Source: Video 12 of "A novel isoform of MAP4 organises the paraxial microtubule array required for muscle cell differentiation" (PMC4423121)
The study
The authors study how microtubules are arranged as mouse C2C12 muscle cells differentiate, and test what oMAP4, an isoform of microtubule-associated protein MAP4, does in cells and with purified proteins.

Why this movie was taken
It belongs to the purified-protein experiments; no cells are filmed. Microtubules assemble from pig brain tubulin, part of it X-rhodamine-labelled (greyscale), on short stabilised seeds fixed to a coverslip by biotin and streptavidin. The seeds carry a different dye (HiLyte647) and do not appear as a separate colour in the frames shown. The text cites this movie for control chambers, so it is taken to be the buffer control without oMAP4; the caption does not say so. A companion movie has 80 nM GFP-oMAP4. TIRF microscopy, single panel, 292 frames; the printed clock runs from 0 to 582 s, so about 2 s per frame. Scale bar 10 µm.

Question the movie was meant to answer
How do dynamic microtubules behave over time, and what happens when a growing one meets another?

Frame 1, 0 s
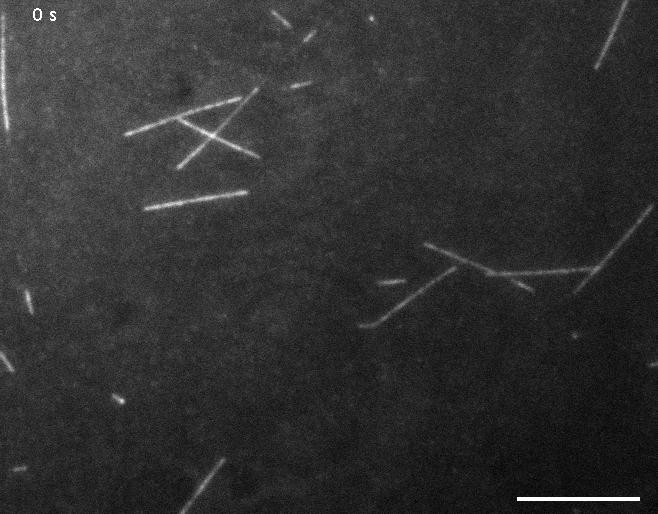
The system is microtubule assembly reduced to tubulin, nucleotide and seeds. αβ-tubulin dimers, normally bound to GTP, add to the ends of stabilised seeds held on the glass, and the GTP is hydrolysed after the dimers enter the lattice. From other work, a cap of GTP-tubulin keeps an end growing; when the cap is lost, protofilaments peel outward and the end shrinks rapidly (catastrophe), sometimes recovering (rescue). The plus end grows faster and generally reaches further than the minus end. With no motors and presumably no oMAP4, any response to an encounter should come from tubulin chemistry, filament stiffness and surface tethering, a baseline for asking whether oMAP4 changes what happens when microtubules meet.

Assembly is already under way: several microtubules are about 7–10 µm long, while others are only 1–2 µm, either barely extended from their seeds or recently shortened. Such unequal lengths in one tubulin pool fit ends that switch independently, but one frame cannot show which are growing or which end is plus. Most filaments are nearly straight, as expected for stiff polymers, and lie at varied angles, probably set by how the seeds landed. Some cross and others have an end against a neighbour's side, with no obvious parallel bundles. The diffuse haze is probably largely unpolymerised labelled tubulin.

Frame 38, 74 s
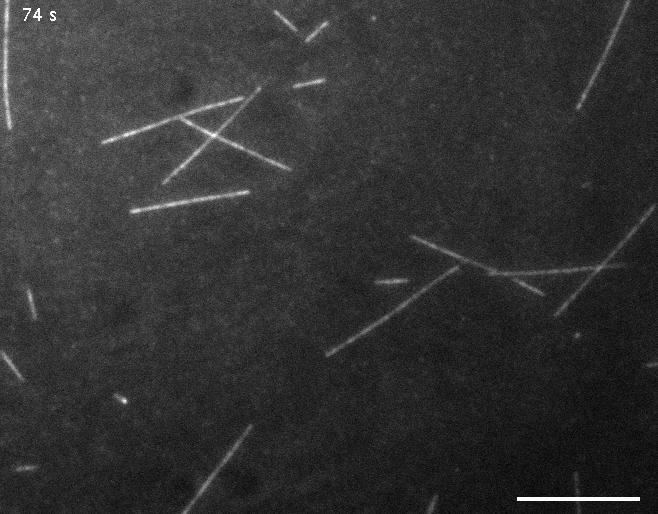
The microtubules are in a net growth phase: tubulin is being added faster than it is lost, and no catastrophe is evident. Most long filaments gained roughly 1.5–4 µm in 74 s, about 1–3 µm/min, mainly at one end, probably the plus end, while the opposite end often barely moved. At least one filament lengthened unequally at both ends. Short filaments also grew, though less, and two more extended into view, so free tubulin is still sufficient for elongation.

One tip that began against a neighbour's side was faintly beyond it by about 20 s and reached roughly 2 µm past by 74 s on the same heading, so contact held it only briefly, if at all. The part past the crossing is dimmer than the rest of the shaft, so the tip has probably climbed over the obstacle and partly left the TIRF field. Another microtubule began with a bent tip that straightened by about 50 s as it grew, probably elastic recoil of a stiff polymer. So far, crossing happens without bundling.

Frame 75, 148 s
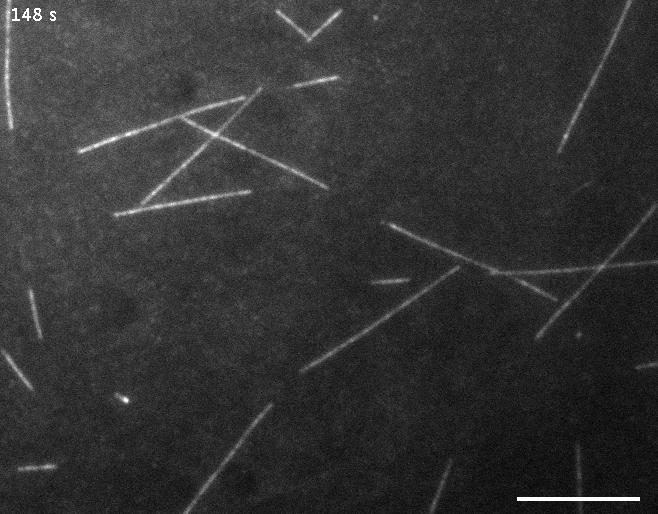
The microtubules are still in net growth, with no catastrophe visible. Dimers are still adding mainly at one end of each filament: most leading ends gained about 1–4 µm, or roughly 1–3 µm/min, while the opposite ends scarcely moved. One filament again extended at both ends, about 2.6 and 1.2 µm, probably its plus and minus ends respectively. Sustained growth suggests that GTP caps are being renewed and free tubulin is not yet limiting.

The microtubule that crossed its neighbour earlier kept its heading, became clearer beyond the crossing and left the field by about 124 s. This strengthens the view that it slid over the obstacle rather than being captured.

Another encounter has just begun: a short microtubule closed the last gap to the near-stationary end of its neighbour by about 136 s, forming a V. It has not visibly passed in the few seconds since, too soon to tell a steric stall from slow growth. A longer microtubule has just reached another's side at a shallow-to-moderate angle, outcome unknown.

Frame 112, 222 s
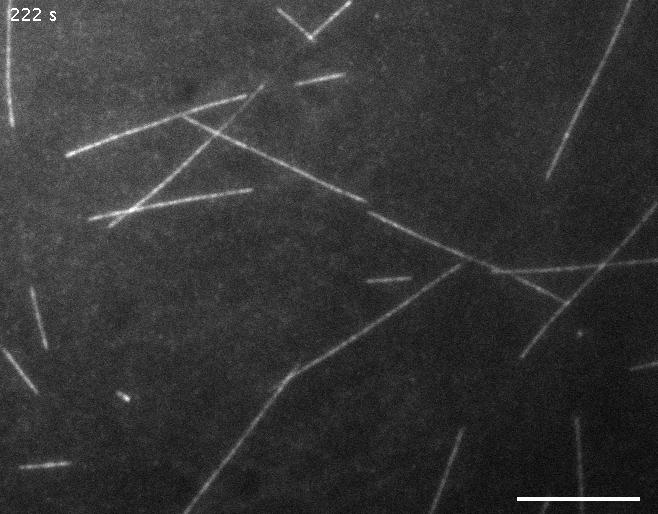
The microtubules are still adding tubulin, and encounters now end in more than one way. Most leading ends gained 1–3 µm with no catastrophe visible, so GTP caps are probably still being renewed. Growth is uneven, however: one isolated leading end stood still until about 184 s, then resumed, so pausing does not require an obstacle.

The microtubule that had just reached a neighbour's side lingered there, appeared faintly beyond it by about 198–210 s, and by 222 s extended roughly 2 µm past on nearly its original heading. This second crossing again favours sliding over the obstacle rather than capture.

Another tip met a neighbour's side by about 184 s and has not visibly passed, probably sterically stalled. The V pair also remains in contact. Elsewhere, two microtubules converged end to end into a bent junction, one curving near its tip. That may be elastic bending under growth; brief sliding alongside cannot be excluded, but no extended bundle has formed.

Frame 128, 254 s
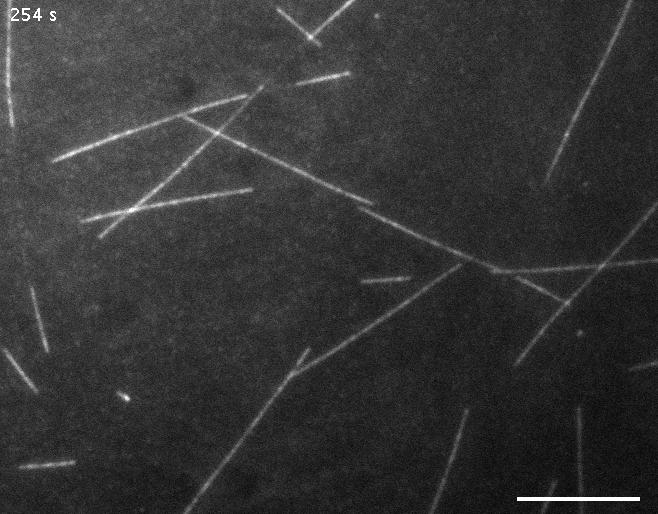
The microtubules are still adding tubulin, and two encounters that looked stalled or bent have become crossings. In the V pair, the tip in contact since about 136 s emerged by about 228 s and now extends roughly 1 µm past its neighbour in line with its own shaft. It advanced slowly during contact, so the neighbour delayed it without capturing it; fluctuations of the tip or of the neighbour's free end probably opened a path.

At the bent junction, one microtubule grew straight through and now protrudes about 2–2.5 µm. This corrects my earlier reading: the bend was mostly two separate filaments meeting at an angle, not one curving elastically.

Two nearly collinear tips also grew past each other in opposite directions, overlapping by about 1.5 µm yet staying visibly separate. Even close antiparallel growth does not zip them together here, as expected without a crosslinker. Free leading ends mostly gained 0.5–2 µm, with no catastrophe evident. One free end lost sight of its last 2 µm or so at about 234–252 s, then regained over 1 µm within 2 s, far too fast for polymerisation, so that tip was out of the TIRF field rather than shrinking. Other ends still abut neighbours' sides, perhaps stalled or simply slow-growing.

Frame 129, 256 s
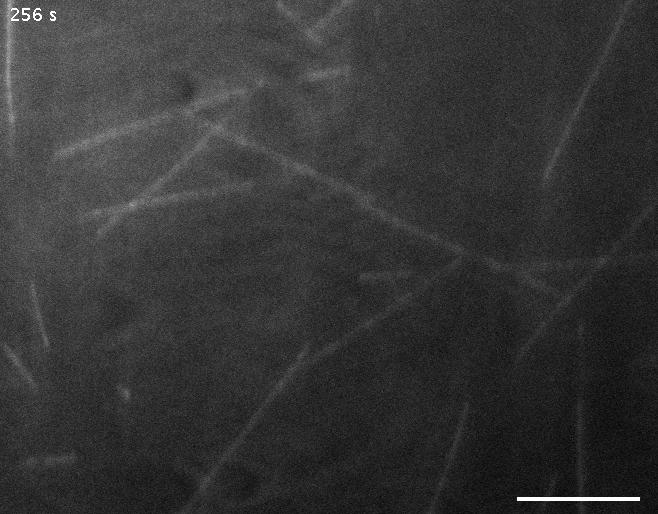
The microtubule network probably did not change in these 2 s. At the earlier rates a tip would add only about 0.05–0.1 µm, too little to resolve here. The filaments keep their angles and crossings while all of them blur, dim and shift slightly together, which points to a focus disturbance rather than synchronous tubulin loss. The segment beyond one crossing nearly vanishes, but a spot persists near its former tip, so this is not evidence of catastrophe.

A few microtubules now show faint, roughly collinear extensions beyond their previously visible ends, the longest about 7 µm. Polymerisation cannot add that much in 2 s. These are probably existing lengths lying above the glass, glimpsed as the focal or illumination depth changed, though blur could contribute. If so, seeds tether only part of each filament and tips can rise away from the surface. Some of the pauses and stalls I noted may therefore have been tips growing out of view, pending a sharp frame.

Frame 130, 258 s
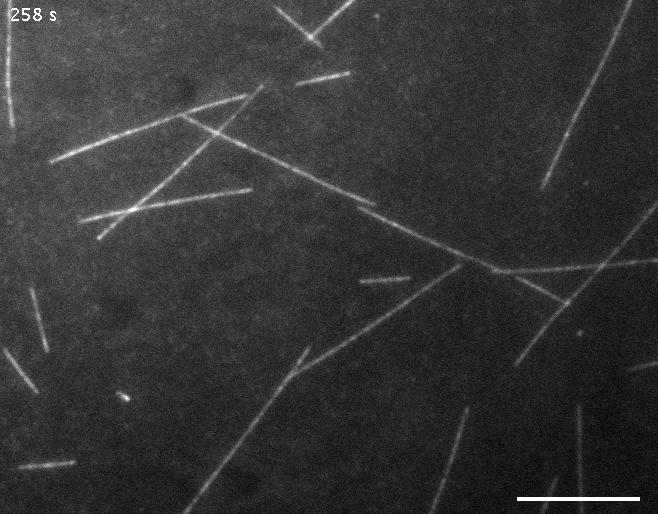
The microtubules came through the disturbance intact, and any growth in these 2 s is too small to resolve. Focus has returned, and every shaft and junction I was following is in place, so the dimming was optical, not a wave of tubulin loss. The nearly vanished segment beyond one crossing is again continuous to its tip, which rules out catastrophe there.

The faint extensions have disappeared, again far too fast for depolymerisation. Beyond one such end, an isolated spot lies roughly 6 µm further on, near where the faint extension had ended. That spot has sat in the same place since 0 s, before this microtubule grew into view, so it is not its growing tip; more likely it is an aggregate or another attachment on the glass. The faint line might be polymer suspended above the glass between the two, but one blurred frame cannot show whose it is. Pauses therefore still need caution.

Contacts remain unbundled: the V tip and the bent-junction tip still protrude beyond their neighbours, and the overlapping antiparallel pair stays separate. Several ends still abut neighbours' sides, and one tip now lies within about 0.5 µm of a crossing filament, a possible next encounter.

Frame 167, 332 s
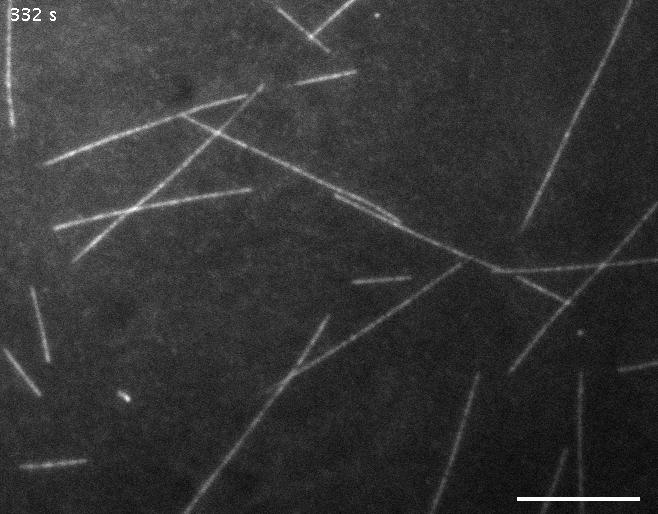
Tubulin is still being added at most leading ends, so GTP caps are probably being renewed, and no long microtubule collapses. One short filament, touching no neighbour at its tip, abruptly lost about 0.6 µm between 268 and 270 s, then regrew past its old length. That looks like a brief cap loss that recovered at once. The fastest tips gained about 2–4 µm in 74 s, roughly 2–3 µm/min, and the two I could follow most closely grew steadily. Short filaments gained only about 0.3–1 µm.

The antiparallel pair gives the clearest test: both tips kept growing past each other, lengthening the overlap from about 1.5 to 6 µm. The shafts stay resolvable along much of it, so proximity alone still does not zip them together. One tip now touches its partner's shaft at a very shallow angle, outcome unknown.

The V and bent-junction tips, once past their neighbours, grew straight on by about 1 and 3 µm. The tip near a crossing filament did not advance. One end I listed as perhaps stalled belongs to the pair's microtubule whose opposite end is growing quickly, so it is more likely a slow minus end than a blocked plus end.

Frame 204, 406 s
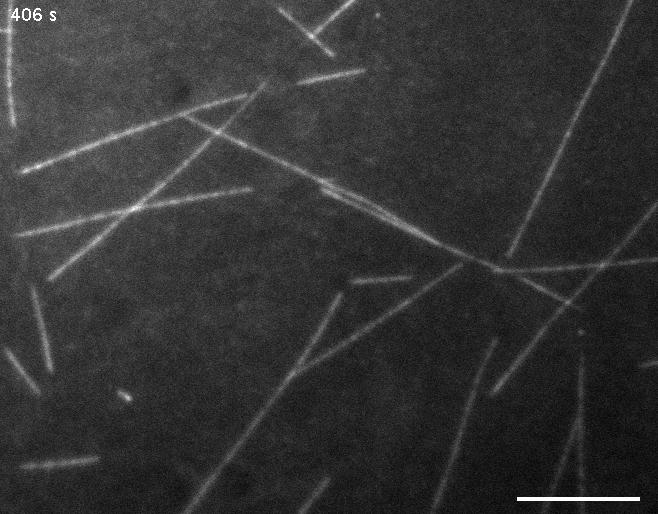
Most microtubules are still growing, but clear catastrophes have now appeared. The bent-junction microtubule's segment beyond the crossing, faint at 332 s, was visible for about 4 µm by 344 s. From about 354 s it shortened along its own axis by nearly 5 µm in 8–10 s, roughly 30 µm/min, stopping on the approach side of its neighbour by about 364 s. The tip then crept back through the contact at about 2–3 µm/min. Progressive retreat followed by regrowth from the shortened end fits GTP-cap loss and rescue better than lifting out of focus. The rescue happened at the crossing, but one case cannot show that contact caused it.

A short filament at the field edge held its length until about 404 s, then lost about 2 µm by 406 s, with no neighbour at its shrinking end. Another short one lost about 0.8 µm at 370–372 s and regrew. Elsewhere leading ends gained about 2–3.5 µm, so the tubulin pool still supports growth.

The antiparallel overlap lengthened to about 10 µm. Its shallow-angle tip now runs unresolved along its partner for 2–3 µm, which near-parallel geometry could produce without attraction; the rest remains split. The probable minus end of one partner emerges faintly beyond the filament it abutted, supporting slow growth rather than permanent blockage. Near the lower field edge, another tip has just met a neighbour's side, outcome unknown.

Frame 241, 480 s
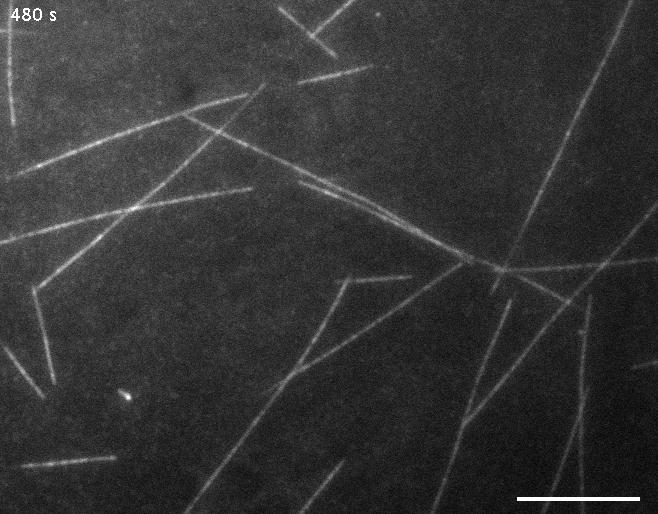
Most microtubules are still adding tubulin, and their encounters keep resolving as crossings. Leading ends mostly gained about 1.2–4 µm, and no new catastrophe is evident. The short filament at the field edge, the one that shrank, has regrown by about 1 µm. That fits a recapped end, though whether it was rescued or restarted from its seed is unclear. The microtubule that collapsed back to the bent junction has crossed it again, showing faintly beyond by about 448 s.

One long microtubule reached the central junction at about 430–444 s, emerged by 456 s and now extends roughly 2 µm beyond on its original heading. The stretch just before the junction lost about three-quarters of its brightness at 440–448 s and stayed dim, while the shaft farther back did not change. A shaft lifted off the glass to pass over the obstacle would do this. The tip near the lower edge also appears faintly past its neighbour. These delays are short, consistent with steric obstacles rather than capture. Another tip has just met a neighbour's side, outcome unknown, and two new end-to-end contacts form angled junctions without alignment.

The antiparallel overlap lengthened by about another 5 µm, to roughly 15 µm. Its far part remains split with the same spacing as before, so the boundary between split and unresolved parts has not advanced like a zipper. One microtubule grew past the fixed isolated spot I noted at 258 s, which fits a surface aggregate.

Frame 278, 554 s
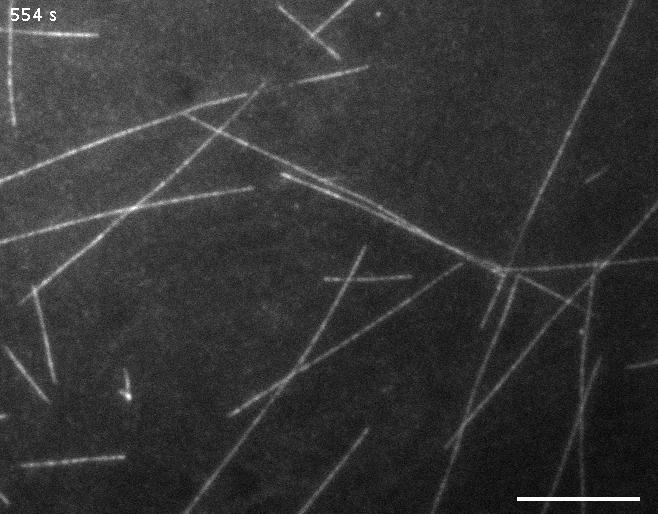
The microtubules are still adding tubulin, and most contacts pending at 480 s have become crossings. Both end-to-end junctions opened: in one, the two microtubules grew past each other by about 3 and 2 µm; in the other, a tip showed faintly beyond by about 506 s and stayed dim to 554 s, as if partly lifted from the glass. A tip abutting a neighbour's side passed by about 504 s. All kept their headings, as stiff, uncrosslinked polymers should. Two other tips have just reached neighbours, outcomes unknown.

Out-of-plane tips gain support: one filament at the field edge gained about 3 µm of visible length in 12 s, then only 2.9 µm over the next 62 s. The jump was probably existing polymer settling into the TIRF field; the slower part fits elongation.

Two new microtubules appeared, each about 2 µm long: one growing from a bright spot, the other from a faint isolated spot from about 500 s. Both spots are probably seeds or aggregates. Two short filaments abruptly lost about 0.6–0.7 µm, at 536–538 and 546–548 s, probably brief catastrophes that have not gone further. The antiparallel pair's far part remains split.

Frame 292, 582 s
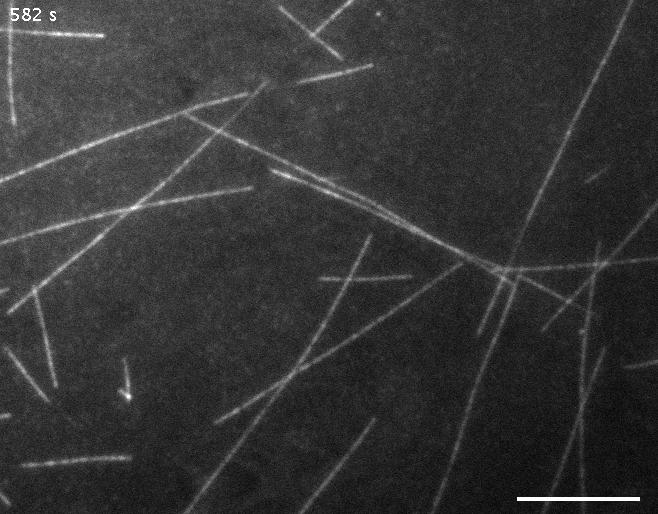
One long microtubule has undergone the largest catastrophe so far, while most of the population keeps adding tubulin. Its tip had grown past a crossing neighbour. It then retreated about 12 µm in 28 s, averaging roughly 26 µm/min, some tenfold faster than growth. Progressive shortening along one line favours GTP-cap loss and protofilament peeling over lifting out of focus. The loss slowed to about 12 µm/min at 562–572 s, when the tip was already about 2–4 µm past the crossing on its way back, then sped up to about 34 µm/min. Patches of more stable lattice might explain this, but the frames cannot show them. The neighbour it had crossed stayed straight and in place, so the crossing neither anchored the shrinking filament nor linked the two.

Elsewhere, many leading ends gained about 1–1.5 µm, so tubulin is not exhausted. Two tips passed through junctions, one extending about 2 µm beyond and the other, from the antiparallel pair, about 1 µm. The pair's far part remains split. The two short filaments that lost tubulin before 554 s have regrown by about 0.4–0.5 µm.

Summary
Tubulin dimers add to the ends of tethered microtubules, presumably behind GTP caps; when a cap is lost, the end should shrink rapidly until it is rescued or reaches its seed. Growth dominated here. From 0 to 582 s most leading ends, probably plus ends, elongated at about 1–3 µm/min while opposite ends barely moved, so the tubulin pool kept supporting assembly. As the filaments lengthened, encounters became frequent and many resolved as crossings, by about 20 s, 210 s, 228–254 s, 456 s and 504–506 s. From about 254 s an antiparallel pair grew past each other, overlapping by about 15 µm at 480 s with the far part still split. Large losses were few: a microtubule lost nearly 5 µm at 354–364 s and regrew from a crossing, a short filament lost about 2 µm at 404–406 s and partly regrew, and a long one lost about 12 µm between 554 and 582 s. Short filaments also lost 0.6–0.8 µm abruptly and regrew, near 269, 371, 537 and 547 s. The 256 s dimming was a focus disturbance. Crossed arrays accumulated without clear bundles.

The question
Presumably without oMAP4, a growing microtubule that meets another usually crosses it on its original heading, sometimes after a delay, and does not visibly turn to follow it. The frames at 222 and 258 s show tips emerging from crossings; 406 and 582 s show continued straight growth and a long, partly split antiparallel overlap whose split did not close over time. Tips often look dim just past a neighbour, and at the central junction the shaft dimmed as its tip emerged, so crossing probably means climbing over. Dynamics are mainly persistent growth, with three larger catastrophes, none with an evident collision as trigger. The movie answers the question clearly for crossing, but partly for pausing, catastrophe frequency and shallow-angle contacts: events are few, polarity is unlabelled and tips can leave the TIRF field. In the companion movie with 80 nM GFP-oMAP4, some converging microtubules instead bend and merge into bright shared bundles, though the two single chambers allow no count.

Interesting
The long microtubule's shrinkage slowed at about 562–572 s, 2–4 µm from the crossing it had left, then sped up. Its lattice might contain a more stable GTP-tubulin patch, a repaired defect or a surface contact; in other work, islands of slowly hydrolysed GTP analogue slow depolymerisation (PMC7423891) and promote rescue (PMC3260198). I am fairly sure of the slowing, unsure of the cause; kymographs of many shrinking ends, with lattice-state probes or altered surface passivation, could separate these.

The microtubule that collapsed at 354–364 s stopped and regrew at the point where it met its neighbour. Contact might leave a defect repaired with GTP-tubulin, or the coincidence may be chance: the long microtubule shrank straight through its crossing at 556–562 s. Confidence in the collapse is fairly high, in a role for contact low; rescue positions mapped against crossings in many chambers would test it.

A bright spot present from 0 s acquired a short microtubule by 554 s, at an angle to the original spot's axis, and a faint spot elsewhere did so from about 500 s. This could be delayed nucleation from seeds or aggregates. Confidence is moderate; imaging the HiLyte647 seeds and varying tubulin concentration would help.

Part of the antiparallel overlap became unresolved while the rest stayed split with constant spacing (332–582 s). Near-parallel geometry explains this best, but weak attraction cannot be excluded. Confidence in attraction is low; polarity-marked seeds, super-resolution spacing measurements and varied salt or crowder concentration could test it.

